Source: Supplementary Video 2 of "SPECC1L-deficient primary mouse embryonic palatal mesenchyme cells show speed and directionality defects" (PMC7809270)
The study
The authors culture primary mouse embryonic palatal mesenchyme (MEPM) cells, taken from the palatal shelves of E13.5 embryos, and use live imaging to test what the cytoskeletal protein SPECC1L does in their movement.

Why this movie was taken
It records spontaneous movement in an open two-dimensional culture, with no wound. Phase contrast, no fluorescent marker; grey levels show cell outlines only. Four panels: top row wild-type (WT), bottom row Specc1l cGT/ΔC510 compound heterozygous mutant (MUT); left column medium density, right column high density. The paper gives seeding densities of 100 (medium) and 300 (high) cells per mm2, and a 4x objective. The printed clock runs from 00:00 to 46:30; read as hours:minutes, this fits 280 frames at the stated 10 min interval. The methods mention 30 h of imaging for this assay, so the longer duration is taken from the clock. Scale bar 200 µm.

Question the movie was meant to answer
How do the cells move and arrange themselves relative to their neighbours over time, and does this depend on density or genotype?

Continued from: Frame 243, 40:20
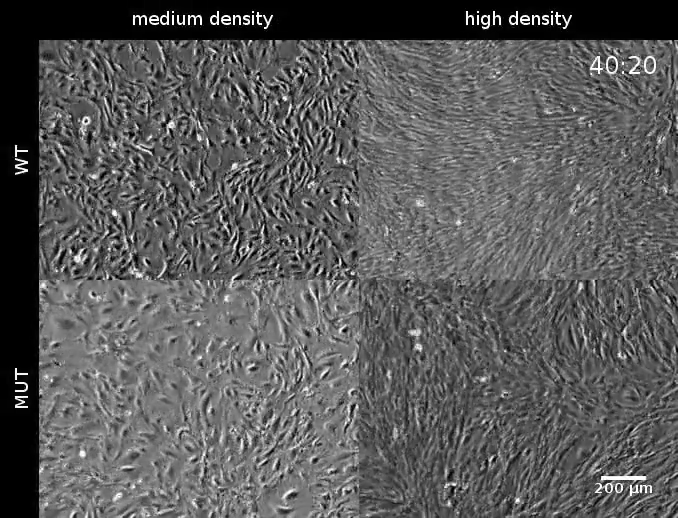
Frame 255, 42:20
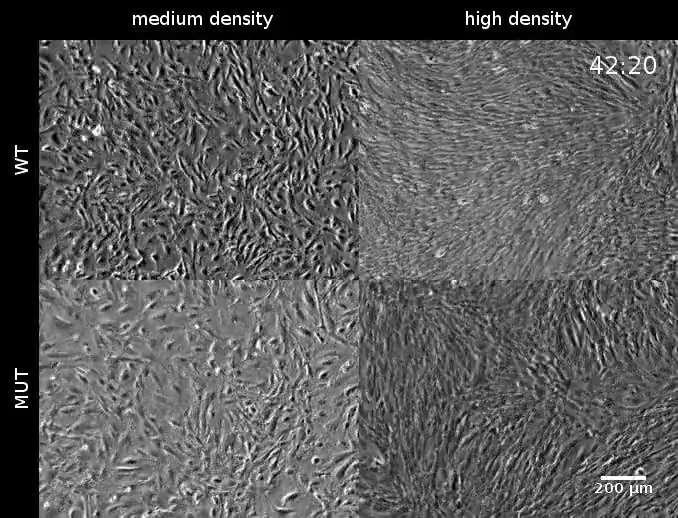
Medium-density WT cells are filling bare substrate and lining up as they do so. In the middle of the field, spindles crawl into a gap and lie in a slanted row, clear by 41:40 and still present at 42:20. The neighbouring slanted group turns steeper over the same period, so contact probably redirects cells without preserving their earlier direction. In the upper-left gap, the rounded cell seen at 40:20 becomes adjacent bright bodies by 40:40, and spread cells occupy the area by 41:40. This favours mitosis over a settled loose cell, although other bright bodies there at 42:20 leave some doubt.

Dense mutant cells form a small, splayed array where the seam had dissolved, distinct by 42:20. It lies beside a second broad, flat cell, which sits between the swaths toward the right and has curved neighbours around it. Differently oriented swaths meet here, so competing neighbours and this obstacle may keep the junction unstable while the left swath persists. Dense WT swaths also hold. Medium-density mutant cells keep loose local rows, and lower density remains a confound.

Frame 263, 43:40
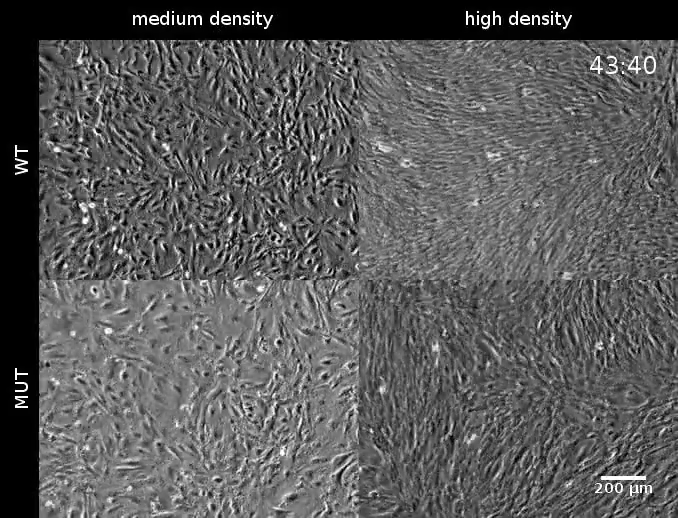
Medium-density WT cells are joining separate rows into a larger radiating array. The central slanted row stays recognisable, while spindles to its upper left line up from about 43:00 into a longer file that is clear by 43:30. By 43:40, this file, the central row and a fan of cells below point toward a shared area. Filling of the gaps probably lets contact alignment bridge neighbouring groups, though mutual pulling toward a focus could look the same. Earlier stars here loosened within hours, so its stability is untested.

Around the upper-left gap, the bright bodies dwindle by 43:30, consistent with respreading. Another cluster at lower left appears by 42:30 and still holds several bright bodies at 43:40; divisions, or loose or dying cells, could explain it.

Dense mutant cells lose the small splayed array, grading into slanted neighbours by 43:40, so that junction is again short-lived. Their left swath and the dense WT swaths persist despite scattered rounding. Medium-density mutant cells remain in loose rows.

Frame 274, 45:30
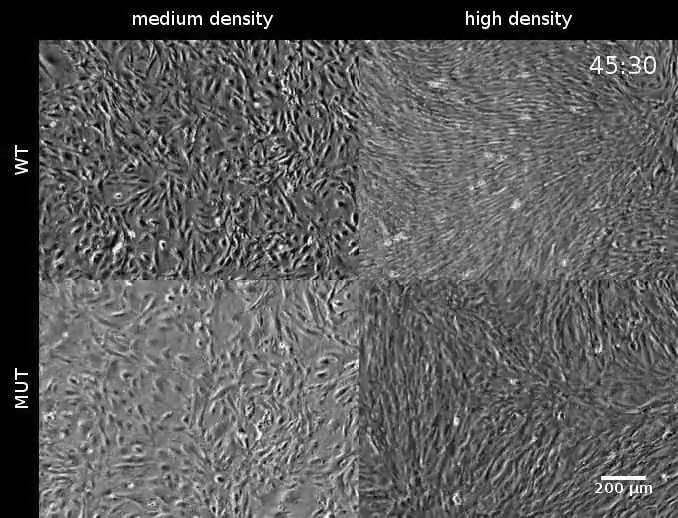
Medium-density WT cells are breaking up the larger radiating array, so joining rows did not stabilise their order. The central slanted row holds until about 44:20, then loosens, and by 45:30 the long file to its upper left has split into shorter, less aligned pieces. The fan below instead tightens around a new focus beside a broad, flat cell that stays in place, its spindles radiating clearly by 45:30. That cell may act as an obstacle or anchor, but neighbours could gather there by chance.

Most bright bodies in the lower-left cluster are gone by 44:00, and others appear further down, so division and loose cells both remain possible. In the medium-density mutant, a bright, elongated body at 44:40 appears as two at 44:50 and is no longer bright by 45:10, consistent with division and respreading.

In the dense mutant, long cells curve along the lower edge of the broad, flat cell at the right-hand junction by 45:30, so spindles skirt such cells in both genotypes. The left swath and dense WT swaths persist, again outlasting scattered rounding.

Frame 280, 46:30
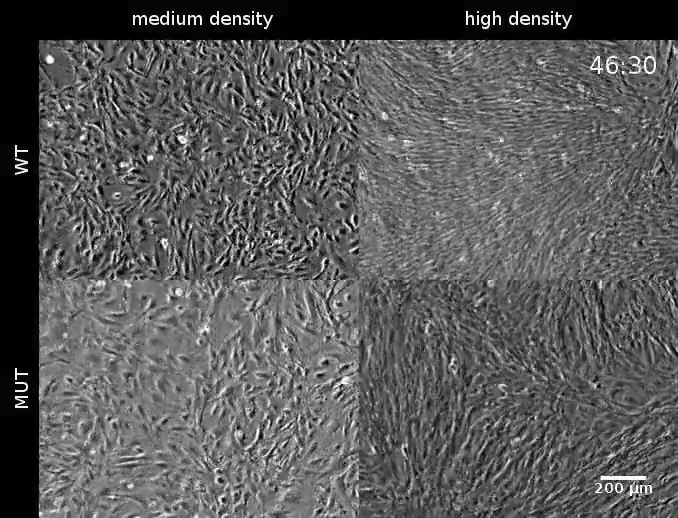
Crowding again preserves order in this final hour, while medium-density WT cells keep revising theirs. Their fan beside the broad flat cell still radiates at 46:20 but looks looser by 46:30, as spindles below it form a steeper row. Most bright bodies at lower left are gone by 46:00, consistent with respreading, while others appear above the fan. A very bright round body appears in the smooth upper-left corner at 46:10 and travels about 70 µm in 20 minutes, far faster than these cells crawl, so it is probably a loose, floating cell rather than one rounding for mitosis.

In the dense mutant, a compact bright cell between swaths at 46:10 to 46:20 becomes an elongated, lobed body by 46:30, possibly dividing. The left swath and the cells curved beneath the flat cell persist, as do the dense WT swaths.

Over the movie, long-lived alignment tracks crowding in both genotypes, so this mutant retains contact-guided order. Cells drift at similar apparent speeds in the two genotypes, about 5 to 7 µm per hour, and distant neighbours share an axis of motion rather than one direction. Uneven density and lack of single-cell tracking leave individual speed and persistence unresolved.

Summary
Palatal mesenchyme cells crawl individually, and contact with neighbours probably turns them parallel; crowding then decides how long that order lasts. In the dense WT culture, short, mixed domains and an open side at 00:00 give way to a mostly filled sheet by 10:40 and long, curved swaths by 21:10. These converge on the steep bundle at one side by 31:00 and last to 46:30. Dense mutant cells also align from the start. Their fan radiates at 21:10 but has lost its clear focus by 38:20, leaving differently oriented swaths that meet around two broad, flat cells.

Medium-density WT cells become more crowded but keep making and losing local groups: parallel clusters at 16:00, a star at 17:50, loosening by 21:10, a radiating array at 43:40, broken by 45:30. Medium-density mutant cells gather too, into a star at 29:20 that disperses after 32:20. Rounded cells, many probably dividing, come and go without breaking the dense swaths.

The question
The movie answers the density part clearly. After six hours, local direction keeps about 60 to 75% of its correlation in the dense cultures of both genotypes, but only about 30 to 45% at medium density, where most groups last an hour to a few hours (16:00 to 21:10; 43:40 to 45:30).

Genotype is answered only for single fields. In dense WT, the correlation of cell axes about 200 µm apart rises from 0.2 in the first ten hours to 0.5 in the last ten; in the dense mutant it starts near 0.4 and stays there. WT cells that far apart also come to share an axis of motion, more than mutant cells do, but by the second half hardly a common direction. Dense cells thus appear to stream both ways along shared axes, as fibroblasts are known to do [PMC10372565]. Apparent speeds are similar in the two genotypes. Weaker growth of order in the mutant could reflect poorer coordination, or its different starting pattern and density; replicate fields and single-cell tracking are needed.

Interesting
First, spindles bend around broad, flat cells about 150 µm across: beside the dense mutant fan (22:30 to 26:40), at the mutant junction (42:20 to 45:30) and in medium-density WT (29:20; 45:30). Such slow cells may act as obstacles that hold swaths apart, or may simply spread where directions already conflict. I am fairly sure they are cells, because each has a nucleus-like centre, and unsure of their role. Labelling nuclei and membranes, then removing single flat cells, would test it.

Second, medium-density WT cells look crowded by 46:30 yet lack long swaths. Order may need a higher density threshold, or time to mature after crowding. I am fairly sure of the pattern, unsure of the reason. Imaging longer, and blocking division across graded densities, would separate these.

Third, dark cell bodies roughly double in both medium-density fields, but the mutant ends about a fifth lower. Rough counts cannot separate the starting densities, so seeding, slower proliferation or more loss could explain it. My confidence in a genotype effect is low. Matched starting counts with nuclear tracking, EdU labelling and a death marker would test it.

